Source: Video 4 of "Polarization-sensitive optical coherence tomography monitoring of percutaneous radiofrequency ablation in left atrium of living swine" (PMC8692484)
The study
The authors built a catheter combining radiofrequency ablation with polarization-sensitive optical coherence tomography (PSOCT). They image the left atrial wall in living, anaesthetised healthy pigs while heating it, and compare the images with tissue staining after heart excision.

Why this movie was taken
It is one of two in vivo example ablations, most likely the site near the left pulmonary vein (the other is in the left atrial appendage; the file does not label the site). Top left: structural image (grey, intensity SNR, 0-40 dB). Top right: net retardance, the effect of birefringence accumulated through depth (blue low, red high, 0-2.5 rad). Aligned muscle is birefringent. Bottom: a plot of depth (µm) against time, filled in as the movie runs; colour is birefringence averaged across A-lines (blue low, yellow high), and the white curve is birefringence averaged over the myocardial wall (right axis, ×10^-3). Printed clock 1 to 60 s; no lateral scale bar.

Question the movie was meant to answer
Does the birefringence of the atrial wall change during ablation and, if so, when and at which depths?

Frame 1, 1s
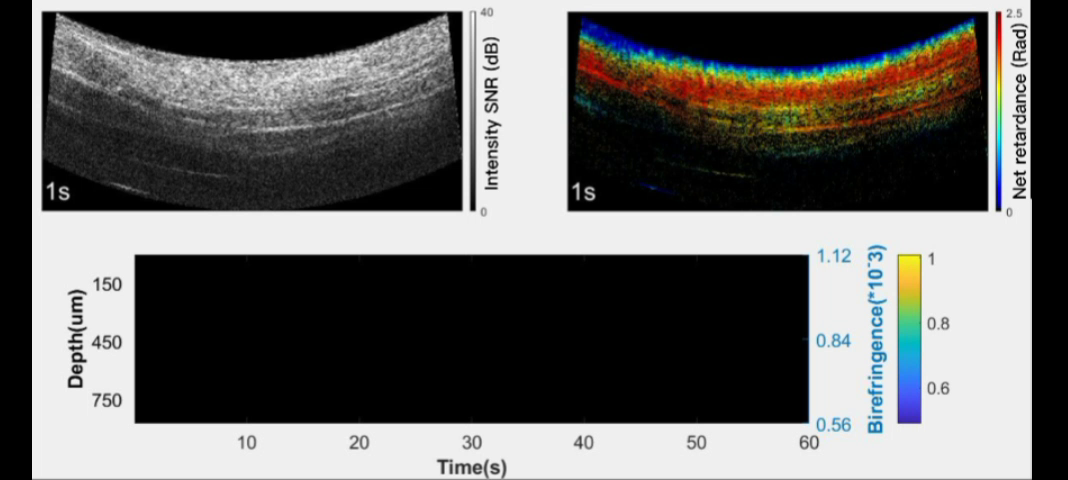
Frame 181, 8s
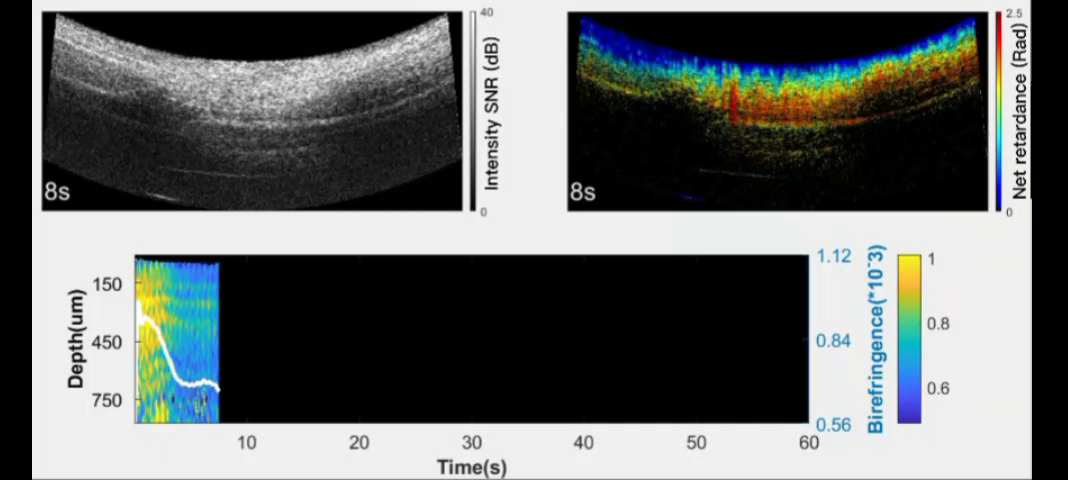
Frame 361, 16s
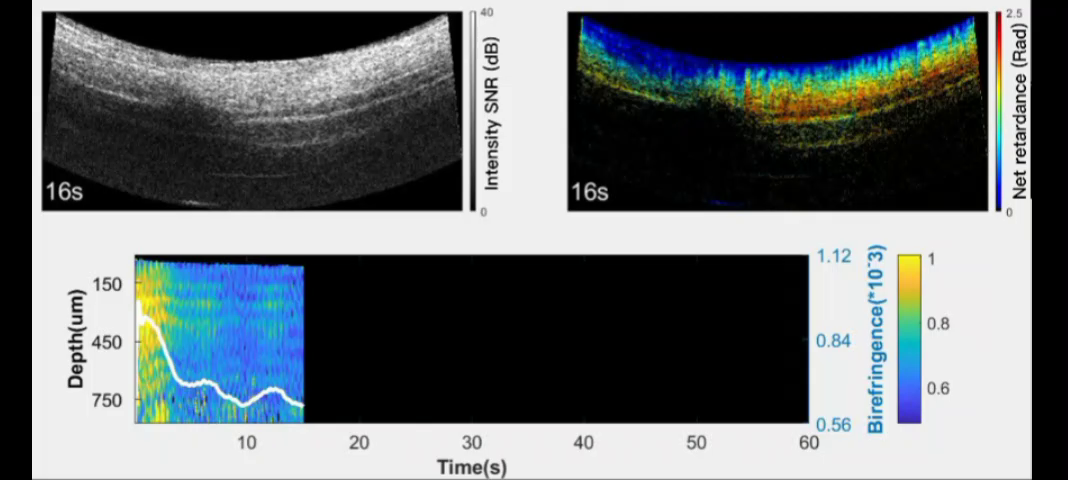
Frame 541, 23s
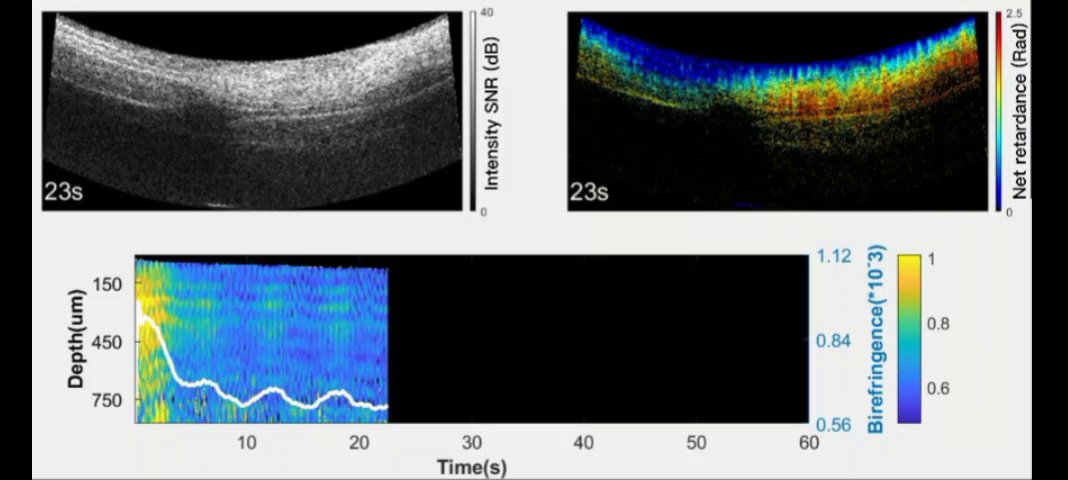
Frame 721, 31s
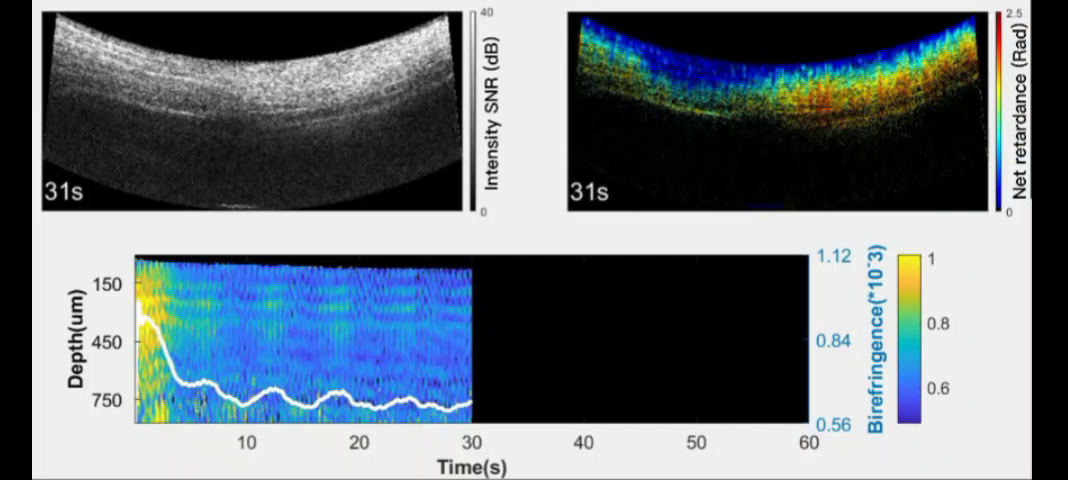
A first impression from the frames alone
The weak sector appears to widen faster during the birefringence drop than its later slide can explain. Seen: at 1 s strong retardance reaches almost to the edge of this flank. By 2 s the weak area is wider, and by 4 s it covers roughly the outer third of the view. From about 4 to 60 s its border only creeps across the centre over nearly a minute. Inference: turning at that slow pace would move the border by only a few percent of the width in 3 s. Much of the early widening may therefore be local, heat-driven loss of alignment, stronger on this flank than in the centre. This qualifies my notes, which treat the sector mainly as older structure carried by a turning view. Uneven electrode contact or current density could make one side disorder first. A brief catheter rotation or contact change at power onset is the main rival.

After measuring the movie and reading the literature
Early widening is mostly view rotation plus heartbeat
In this one pig-heart ablation movie, a weak patch seems to widen quickly as heating starts, but two deep line reflections shift at the same time by nearly as much and the frames compared came from different moments of the heartbeat, so the widening is not good evidence of one-sided heat damage.

Heating heart muscle scrambles aligned proteins, so birefringence falls. The first reader saw a weak patch on one flank spread just as the fall occurred and reasoned that the later slow slide of the view could not explain it. One side of the contact area would then be disordering first.

What could not be tested comes first. Tissue motion could not be tracked independently, there are no raw A-lines, and the paper offers only surface staining for this lesion. The argument rests on two deep reflections. The paper says such features originate in the probe; that these two do is inferred.

The early move of the border is real, but the slide was not slow at that time. The bright reflection moved 0.041 half-widths per second for 3.5 s, then 0.014. The fainter line also moved fast and then slowed, by 0.081 half-widths and then 0.020. Over the same early interval the bright one moved 0.108, and the border 0.10, 0.10 and 0.16 at three depths. None of the three depths has a significant positive excess, frame by frame or with heartbeats as units, where one is significantly negative. Injected shifts of 0.1 and 0.2 were 75-97% recovered.

The stills exaggerated the change. The flank flickers at about 2 Hz; frames 1, 13, 25 and 37 are peaks, frames 43 and 85 are not. Strong retardance reached the edge in 6 of 6 beats before 3 s, 0 of 7 at 3-6.5 s, and 3 of 6 at 6.5-9.5 s. That partial return argues against simple denaturation at the edge, though later peaks stay lower. A red contour also retreats merely because retardance falls everywhere.

Relative to the bright reflection, the shallow sector keeps 0.93 of its retardance and mid-view 0.74; deeper, 0.73 and 0.78. The sector is not consistently the more damaged side.

Several results go against my reading. The deep layer leans positive, at +0.05, or about +0.08 against the fainter line. A strip inside the border falls slightly more and 0.25-0.35 s sooner than mid-view. Over the minute the border gains about 0.1 on the bright reflection, and the sector widens. A small local effect remains possible.

Video 5, the one other testable movie, does not repeat it. The paper prints this ablation at three times but averages across the view and, in what I read, does not discuss lateral drift. Rotation distortion is familiar in endoscopic OCT.

Conclusion, for this one movie: mostly view rotation plus beat sampling, about 82% likely. Why the view turned faster at onset is unknown.

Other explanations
Heat-driven loss stronger on the weak flank. For: the strip just inside the border falls slightly more (0.69/0.67/0.75 against 0.74/0.70/0.78 mid-view) and 0.25-0.35 s sooner than mid-view; deep-band excess up to +0.05. Against: far-view timing is within 0.3 s; the shallow sector falls less than the centre; excess is negative in 2 of 3 bands; smear of a moving edge gives the same sign. As main cause 0.05; as a small deep addition 0.2.
Temporary change of contact on that flank (breathing or tilt). For: beat peaks vanish in 7 of 7 beats at 3-6.5 s and partly return. Against: the shallow border still tracks the spot; recovery is partial; the swing's own best period is 7.0 s while deep brightness gives 6.1 s, so breathing is an inference. Deep contributor 0.3; sole cause 0.06.
Fixed-colour threshold artefact: with a 20-30% fall everywhere a red contour retreats without lateral change; the naive border drifts to -0.45 to -0.22 by frame 118 while the fitted one stays near -0.5. Contributor 0.8.

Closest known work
Nearest: PMC8692484 (opened), the source: same recording, reports the view-averaged fall and heartbeat noise; does not describe the lateral drift or its faster start.
PMC7210786 (opened at passages): earlier right-atrium PSOCT-RFA; catheter manipulation and probe rotation change polarisation and can hide birefringence. Related artefact; no drifting sector in the passages read.
PMC11684757 (opened at passages): rotation distortion is common in endoscopic OCT, corrected by registration or fiducials. Same kind of problem; other device and tissue.
PMC13053061 (opened at passages): successor PSOCT-NIRS catheter; low-birefringence endocardium and partial contact.
PMC1502044 (opened at passages): current density depends on electrode geometry and contact; general support for the uneven-heating rival only.
Left as new: only a quality note on this one movie, that its view drifts laterally and faster at first; no new biology.

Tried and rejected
Speckle cross-correlation for independent tissue shift: lags scattered from -6 to +13 columns though a synthetic 9-column shift was recovered. Simple centroid of the second reflection was contaminated by tissue; background-subtracted tracking replaced it and is lost after about 15 s. Border-zone timing did not resolve (errors 1-6 s). My first wording 'largely reversible' was rejected: recovery is partial. Net retardance approaches 2 rad in the 25-45 px band, so deep ratios may understate loss in strong muscle. The frame-level bootstrap in a check ignores autocorrelation; the beat-level one has only four beats per side.

